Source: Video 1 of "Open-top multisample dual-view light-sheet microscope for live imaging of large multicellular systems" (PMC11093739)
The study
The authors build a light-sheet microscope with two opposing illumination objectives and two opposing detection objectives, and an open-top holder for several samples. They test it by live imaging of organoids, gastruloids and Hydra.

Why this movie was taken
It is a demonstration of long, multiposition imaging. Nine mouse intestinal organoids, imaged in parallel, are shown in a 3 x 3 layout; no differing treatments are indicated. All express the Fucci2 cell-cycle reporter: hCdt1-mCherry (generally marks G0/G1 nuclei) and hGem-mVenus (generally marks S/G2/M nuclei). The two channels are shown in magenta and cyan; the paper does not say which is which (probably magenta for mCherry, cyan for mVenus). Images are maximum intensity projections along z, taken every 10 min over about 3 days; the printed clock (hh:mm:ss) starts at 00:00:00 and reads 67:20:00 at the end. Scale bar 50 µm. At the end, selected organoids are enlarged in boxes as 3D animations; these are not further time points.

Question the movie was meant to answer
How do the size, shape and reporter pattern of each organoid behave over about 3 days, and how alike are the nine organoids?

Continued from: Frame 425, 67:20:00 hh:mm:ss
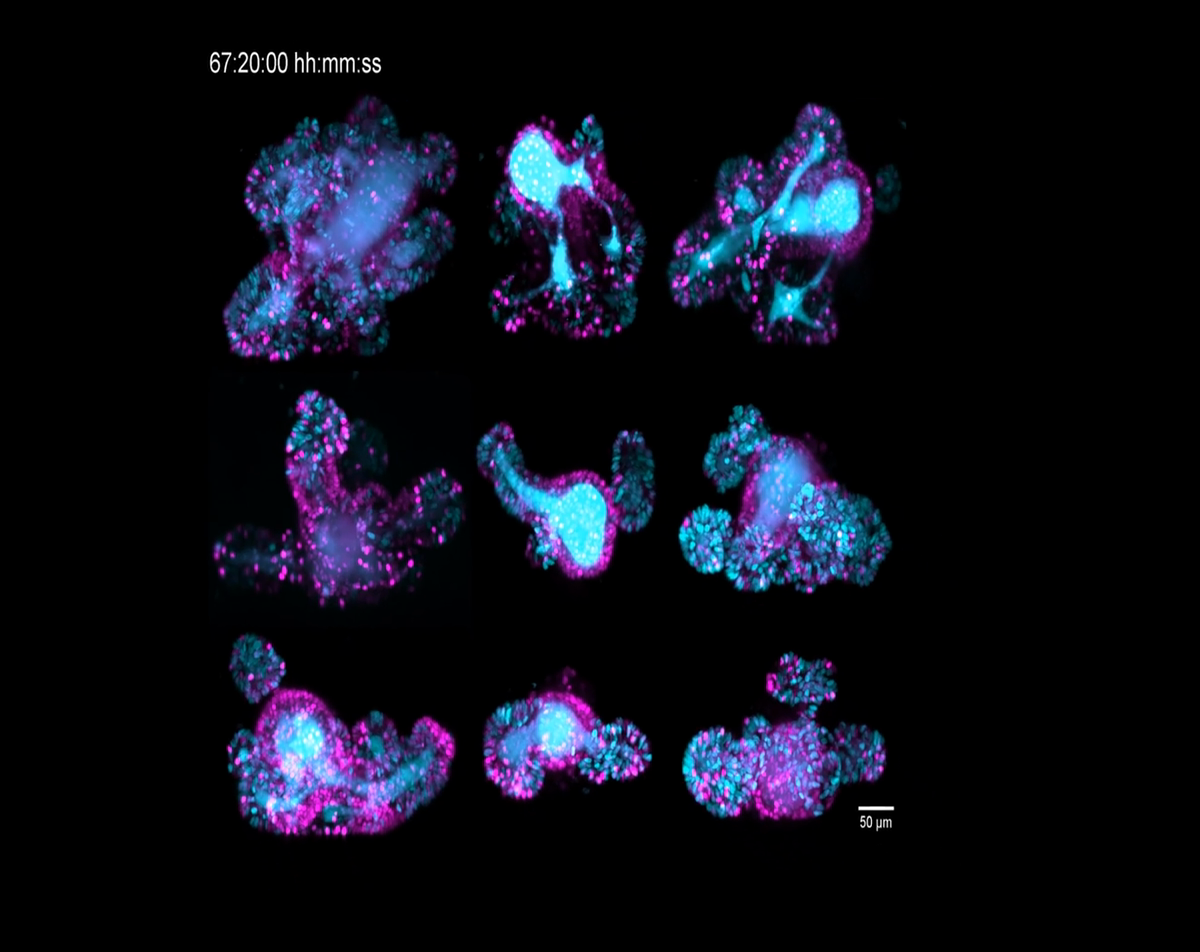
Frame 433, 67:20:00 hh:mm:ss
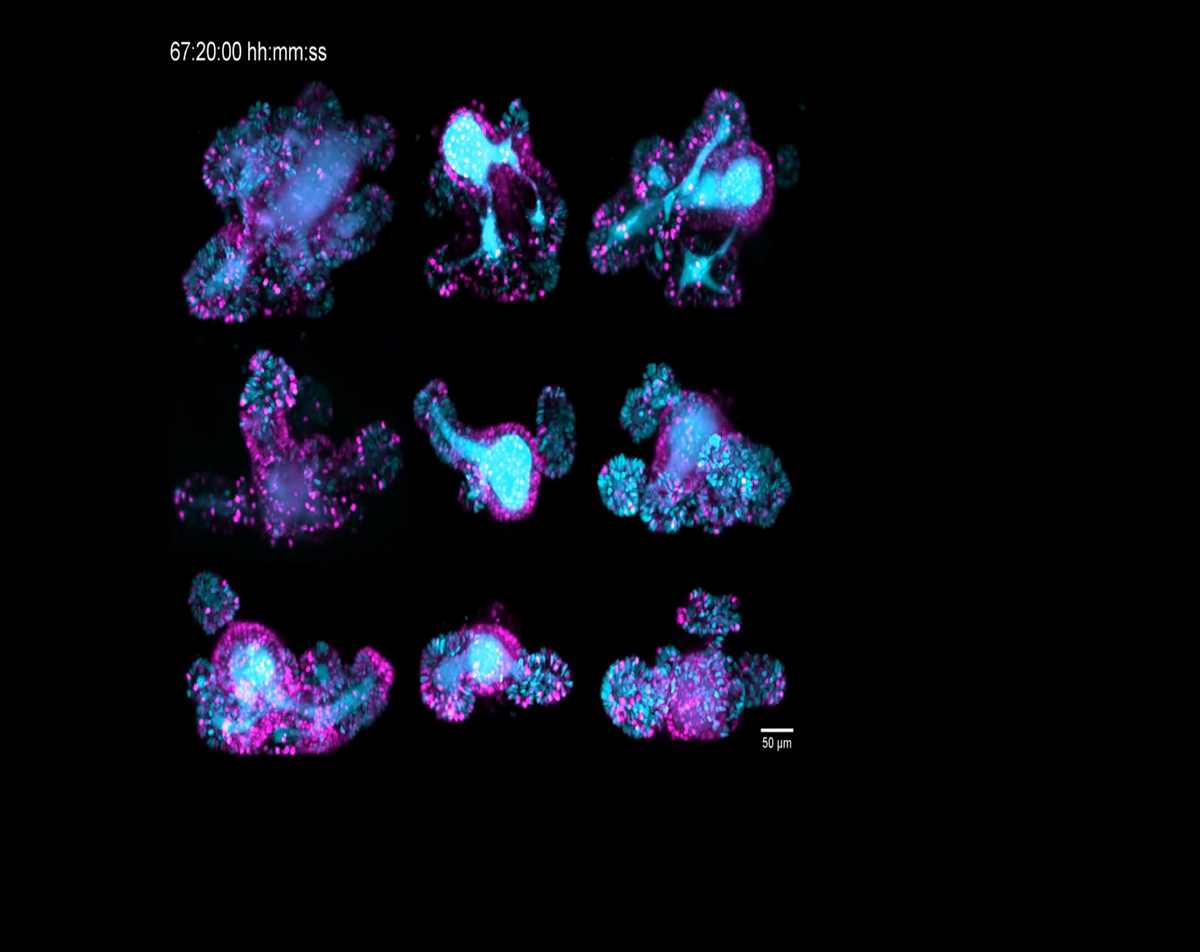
The organoids do not change here: the clock stays at 67:20:00, and tissue and scale bar shrink together as the display zooms out, so this is no evidence of contraction, growth or cell-cycle change.

The same endpoint does show how the cells are packed. In the round buds of the bottom-row organoids, many hGem nuclei are elongated and point toward the bud's centre, as expected for tall, crowded crypt cells arranged around a small lumen. The hCdt1 nuclei around the central organoid's filled cavity look rounder and form a thin rim, which fits a shorter or more stretched villus-like epithelium. Luminal pressure could contribute to that difference, but neither cell borders nor pressure is measured, and the projection can distort apparent nuclear shape.

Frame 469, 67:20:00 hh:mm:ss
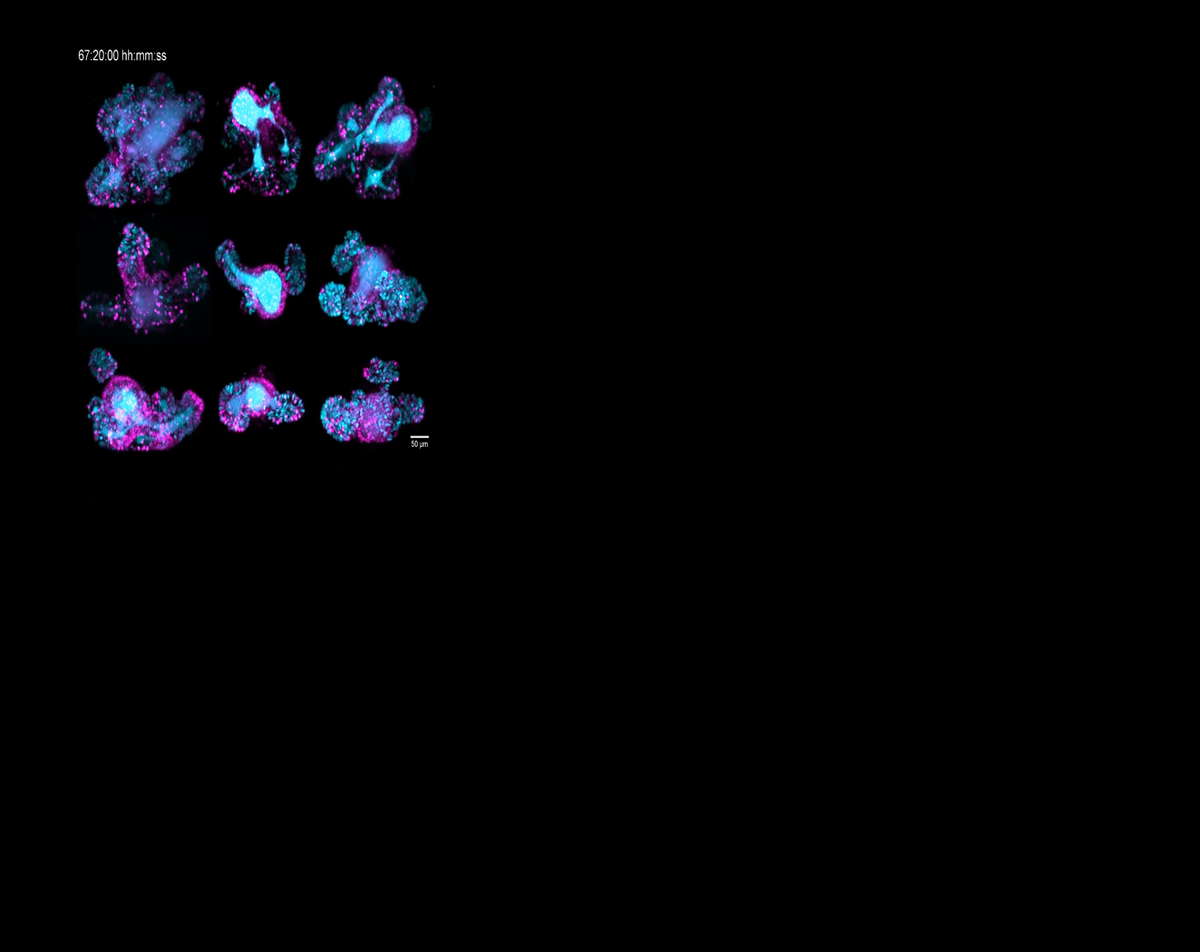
The organoids have not changed: the clock holds at 67:20:00, and tissue and scale bar shrink together as the display zooms out further. This says nothing about growth, contraction or cell cycle.

Seen side by side, the nine endpoints do not reveal a simple link between luminal filling and proliferation. The organoid beside the scale bar and the one above it carry hGem-rich crypts around only modest luminal signal, whereas the central, star-shaped and brightest oval organoids have intensely filled cavities. But this glow hides the nuclei in front of and behind it and falls in the same channel as hGem, so flat projections cannot rank how many cells are cycling. Luminal brightness probably depends on how much shed material each organoid has accumulated and whether it has leaked out.

The brightest lumens glow mainly in the mVenus channel although hCdt1-rich cells line them. At the start, the central organoid's cavity glowed in both channels, so its apparent content has changed over the three days. This favours autofluorescent material or mVenus left from shed cycling cells over reporter retained by shed G0/G1 cells, but no control without reporter is shown.

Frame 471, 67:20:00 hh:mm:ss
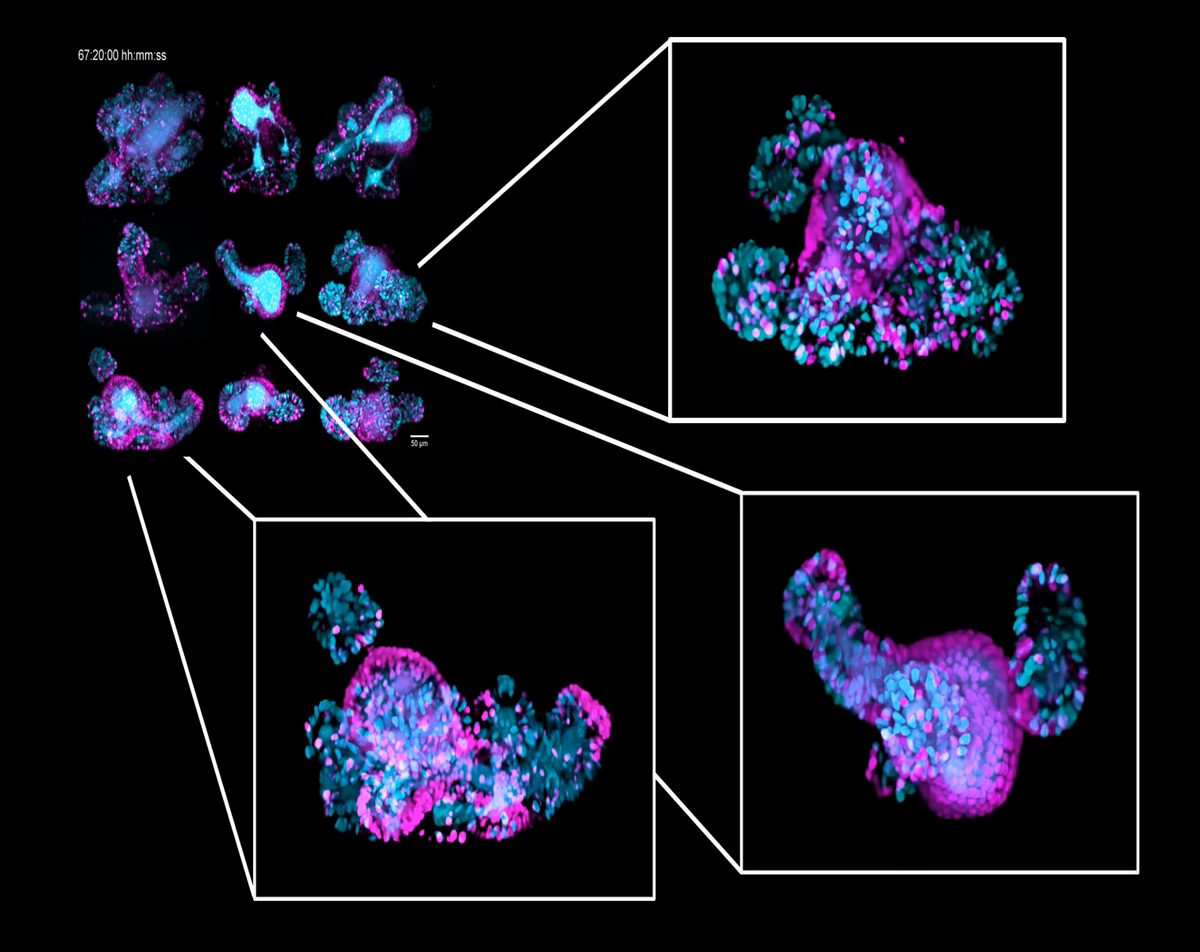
The organoids have not advanced in time. These 3D renderings of the same endpoint show epithelium that luminal glow had hidden; the dimmer lumens are a display effect, not emptying.

In the central organoid, closely spaced hCdt1 nuclei form a continuous sheet over the body, supporting a villus-like domain largely in G0/G1. A sharply bounded cluster of hGem nuclei lies over it, probably a crypt bud facing the viewer. The organoid above the scale bar and the bilobed one carry similar mixed, hGem-containing clusters over their bodies. Luminal glow had therefore concealed cycling cells around filled cavities.

The central organoid's detached-looking bud is a hollow epithelium touching the body at an hCdt1-rich zone, probably its neck. Several arm tips also carry hCdt1 nuclei, perhaps Paneth cells or progenitors in G1, so crypt ends are not uniformly in S/G2/M.

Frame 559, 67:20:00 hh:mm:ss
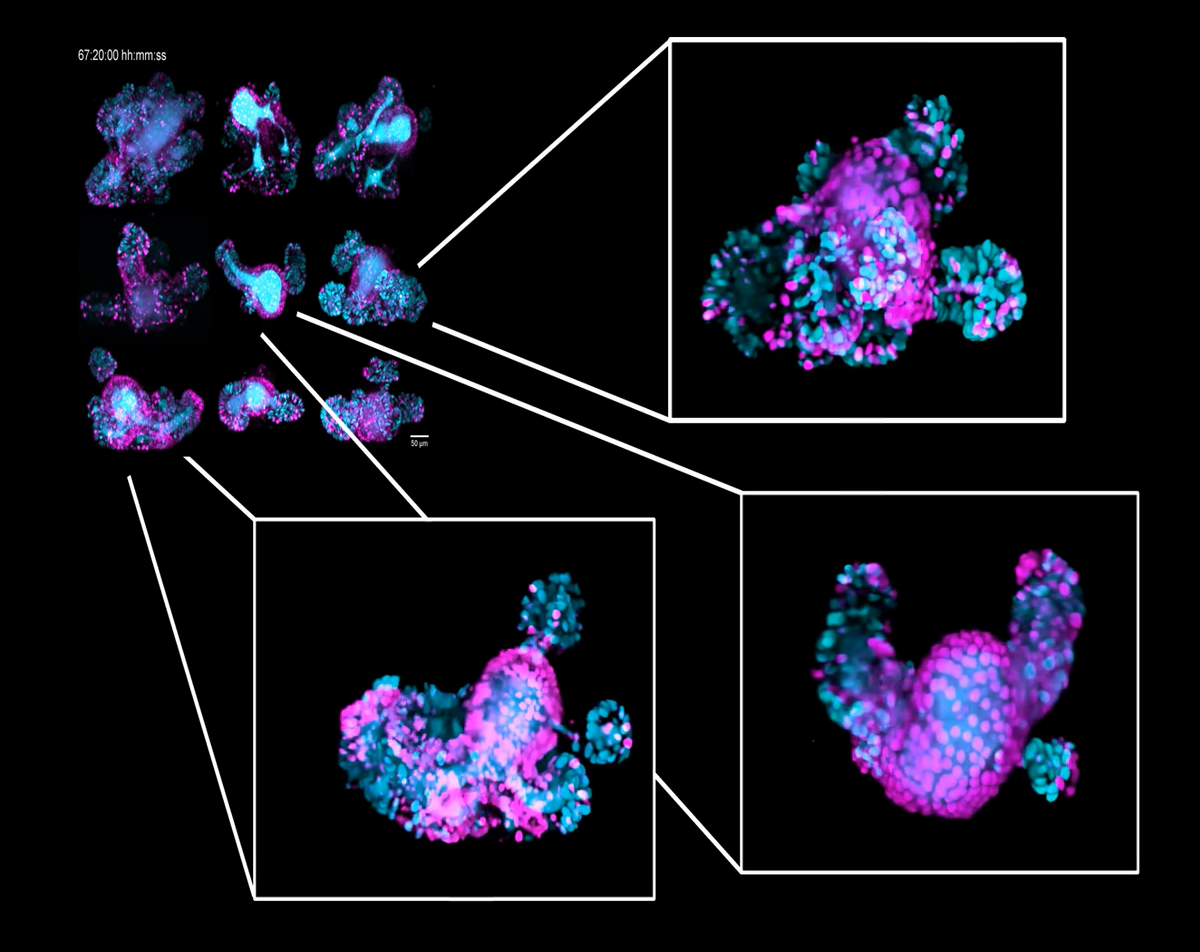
The organoids have not advanced in time: these renderings of the 67:20 endpoint rotate, so buds that seem to swing or merge are not moving.

Turning the central organoid shows that the hGem cluster over its body is a short, wide crypt projecting from the wall, as suspected. The exposed body wall is almost entirely hCdt1 nuclei, spaced widely enough for luminal signal to show between them. Cell-cycle activity is therefore partitioned more sharply than the flat projections suggested: most cycling cells sit in crypts, around a largely G0/G1 sheet that is probably stretched over its contents. The small hGem-containing bud on the far side is the flank bud that arose from about 48 h, but the wide crypt had been hidden, so the projections did undercount crypts.

The detached-looking arm appears to run into the body, although overlap could mimic this join. In the bilobed organoid, the upper bud meets the dome through a narrow neck of nuclei, and a second round bud lies beside a faint strand. In the paper's optical sections of an organoid matching the bilobed one, the upper bud touches the dome at an hCdt1-rich base and holds its own luminal material, while the long arm's lumen runs into the body cavity. So these buds are probably attached by thin stalks, but a lumen passing through a stalk is not shown.

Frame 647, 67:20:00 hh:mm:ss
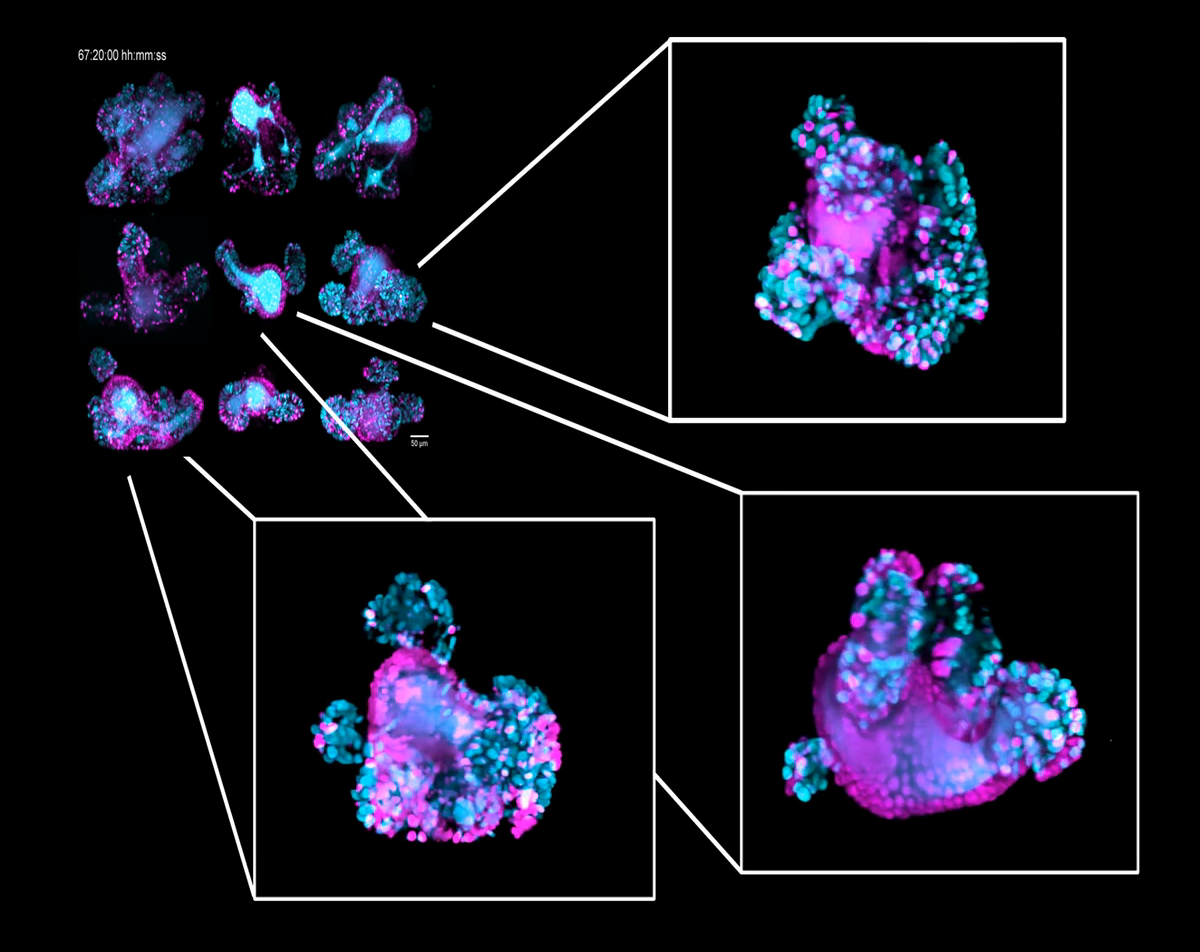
The organoids have not advanced in time: the 67:20 endpoint is still rotating, so buds that appear to cross the body are not moving.

The new angles show that the central organoid's crypts relate differently to its cavity. A broad crypt with hGem nuclei around its rounded end opens widely into the body, and luminal signal runs into it without a break. The nuclei-poor surface there may be where the imaged volume is cut or dim, so it need not be bare epithelium. The detached-looking arm instead forms a ring of nuclei around a dark lumen and closes at its base beside the body. This weakens my suggestion that it runs into the body; its neck is probably very narrow or sealed, keeping shed material out.

In the organoid above the scale bar, hGem-rich crypts surround the hCdt1 body on several sides. The bilobed organoid's second round bud shows a gap from the body, so its attachment remains unproven.

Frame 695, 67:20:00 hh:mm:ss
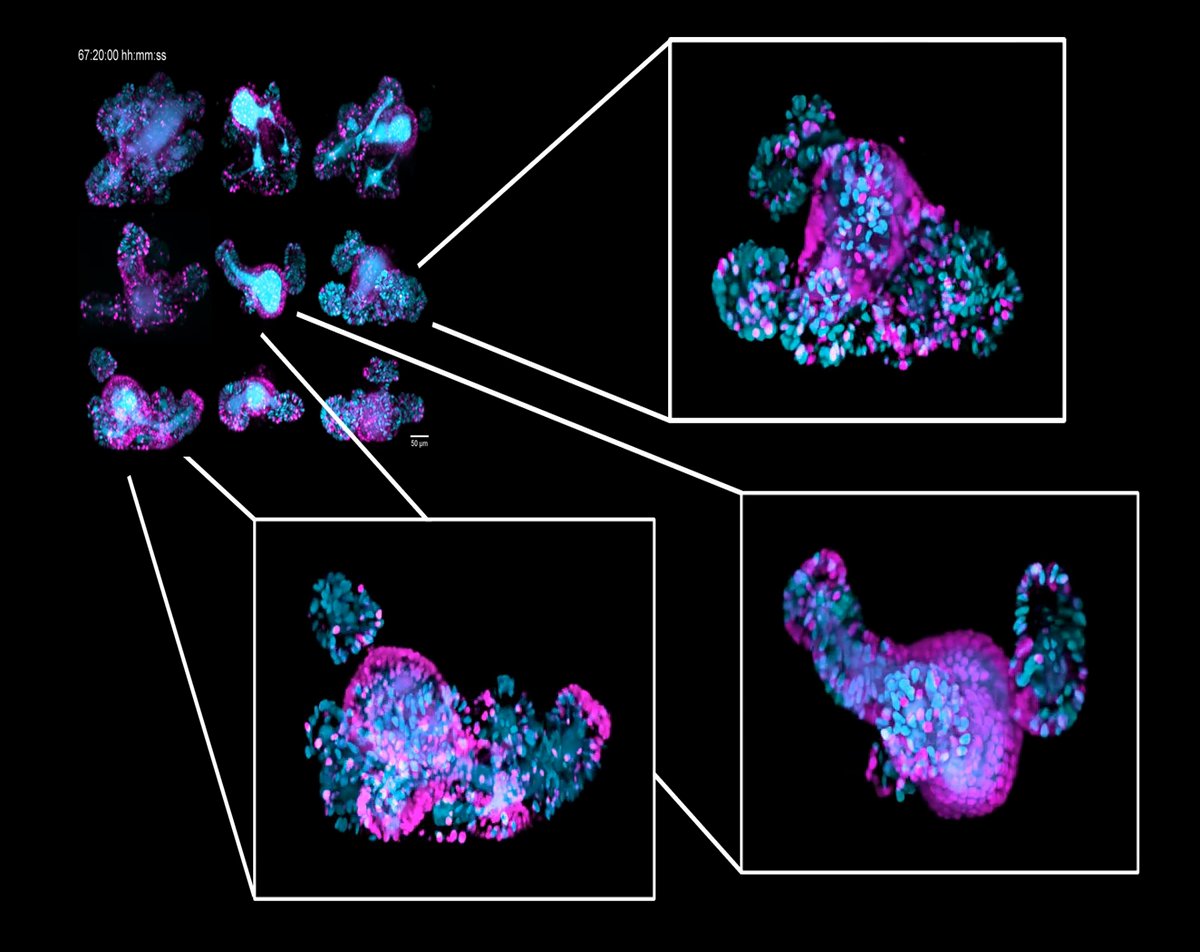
The organoids have not advanced in time; the 67:20 endpoint keeps turning back toward its starting view.

The turn shows that the central organoid's broad crypt ends in a closed, rounded cap, where closely packed hGem nuclei mix with scattered hCdt1 nuclei. The change to widely spaced, almost purely hCdt1 nuclei around it is abrupt, so cells probably leave the cycle within a short distance of the crypt mouth. The detached-looking arm still surrounds a dark lumen but meets the body wall at a small hCdt1-rich contact on its side, near its base. This favours a very narrow or sealed neck over full separation, although an open passage is not shown.

The central organoid's long arm keeps an hCdt1-rich tip throughout the turn, so overlap alone does not explain it. The bilobed organoid's outer arm has a broader hCdt1-rich cap, and the same outer edge of that lobe already carried clustered hCdt1 nuclei at 0 h and through the early hGem-rich phase. A patch that persists for three days suggests lasting G0/G1 cells, such as Paneth or differentiated cells, more than progenitors passing through G1, but nothing here identifies them.

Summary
Each intestinal organoid is an epithelium that renews itself: progenitors divide in crypts, and their daughters pass into a villus-like domain and stop cycling. Here hGem-mVenus marks S/G2/M and hCdt1-mCherry marks G0/G1. At 0 h the organoids ranged from compact and intermixed to already lobed. By 14:30 most were forming hGem-rich buds while their bodies grew little, and three laggards went through a shared hGem-rich swing that peaked at about 12 to 13 h. They then broke symmetry at about 17 to 29 h, when coherent hCdt1-rich patches formed and neighbouring epithelium budded. From 29 to 58 h crypts lengthened and multiplied, and glowing luminal material, probably shed cells or debris, spread into several arms, suggesting connected lumens. From about 49 h one organoid lost hGem nuclei from its lower crypts, and from about 62 h another lost luminal signal from its body and arms together. By 67:20 all nine were budded. The later rotating views add no time, but show crypts set around hCdt1-rich walls. Wnt, contraction and differentiation probably drive this layout, but none was labelled.

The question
The movie answers the question well for size and partly for pattern. All nine organoids grow outward mainly by budding, and their projected outlines enlarge 2.3- to 4.7-fold in 67 h. The largest gains, 3.8- to 4.7-fold, belong to the three organoids that shared the early hGem-rich swing, so starting state seems to matter. Reporter states go from intermixed in these organoids to hGem-rich crypts around mostly hCdt1-rich bodies. The 67:20 endpoint shows that the nine share this plan but differ in timing, crypt number, arm length, luminal filling and late cycle balance. Limits remain: outline is not volume, projections hide crypts, as the 3D view of the central organoid showed, and luminal glow masks nuclei. Some lower edges are flat, so a surface or the limit of the imaged volume may shape or cut them. Nine organoids are a small sample.

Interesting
First, three separate organoids swung from hCdt1-leaning to hGem-rich together, peaking within about two hours of each other. A shared disturbance before imaging, such as passaging or a medium change, could have partly synchronised S-phase entry. I am confident of the swing but not of its cause. Imaging organoids at set delays after plating, with EdU pulses, would test this.

Second, one organoid lost hGem nuclei from its lower crypts after about 49 h while its neighbours showed no comparable loss. Local niche loss, differentiation or cell death could explain this. I am fairly confident of the loss but not of its cause. Lgr5, lysozyme and cleaved caspase-3 staining would separate these.

Third, luminal material spreads into some crypts but not others. The central organoid's side bud surrounds a dark lumen, and the finger-bearing organoid lost over half of its core signal in about five hours while the other eight stayed steady. Necks may seal, and lumens may leak or burst. The loss is real, but release is only one explanation. Injecting fluorescent dextran into the body, with a membrane or ZO-1 reporter, would test both.

Fourth, some arm tips are hCdt1-rich, although crypt ends should hold dividing cells. In the bilobed organoid this patch is present from 0 h, which favours lasting Paneth or differentiated cells over G1 progenitors, but cell identity is unknown. Lysozyme, Olfm4 and Ki67 staining after imaging would identify them.

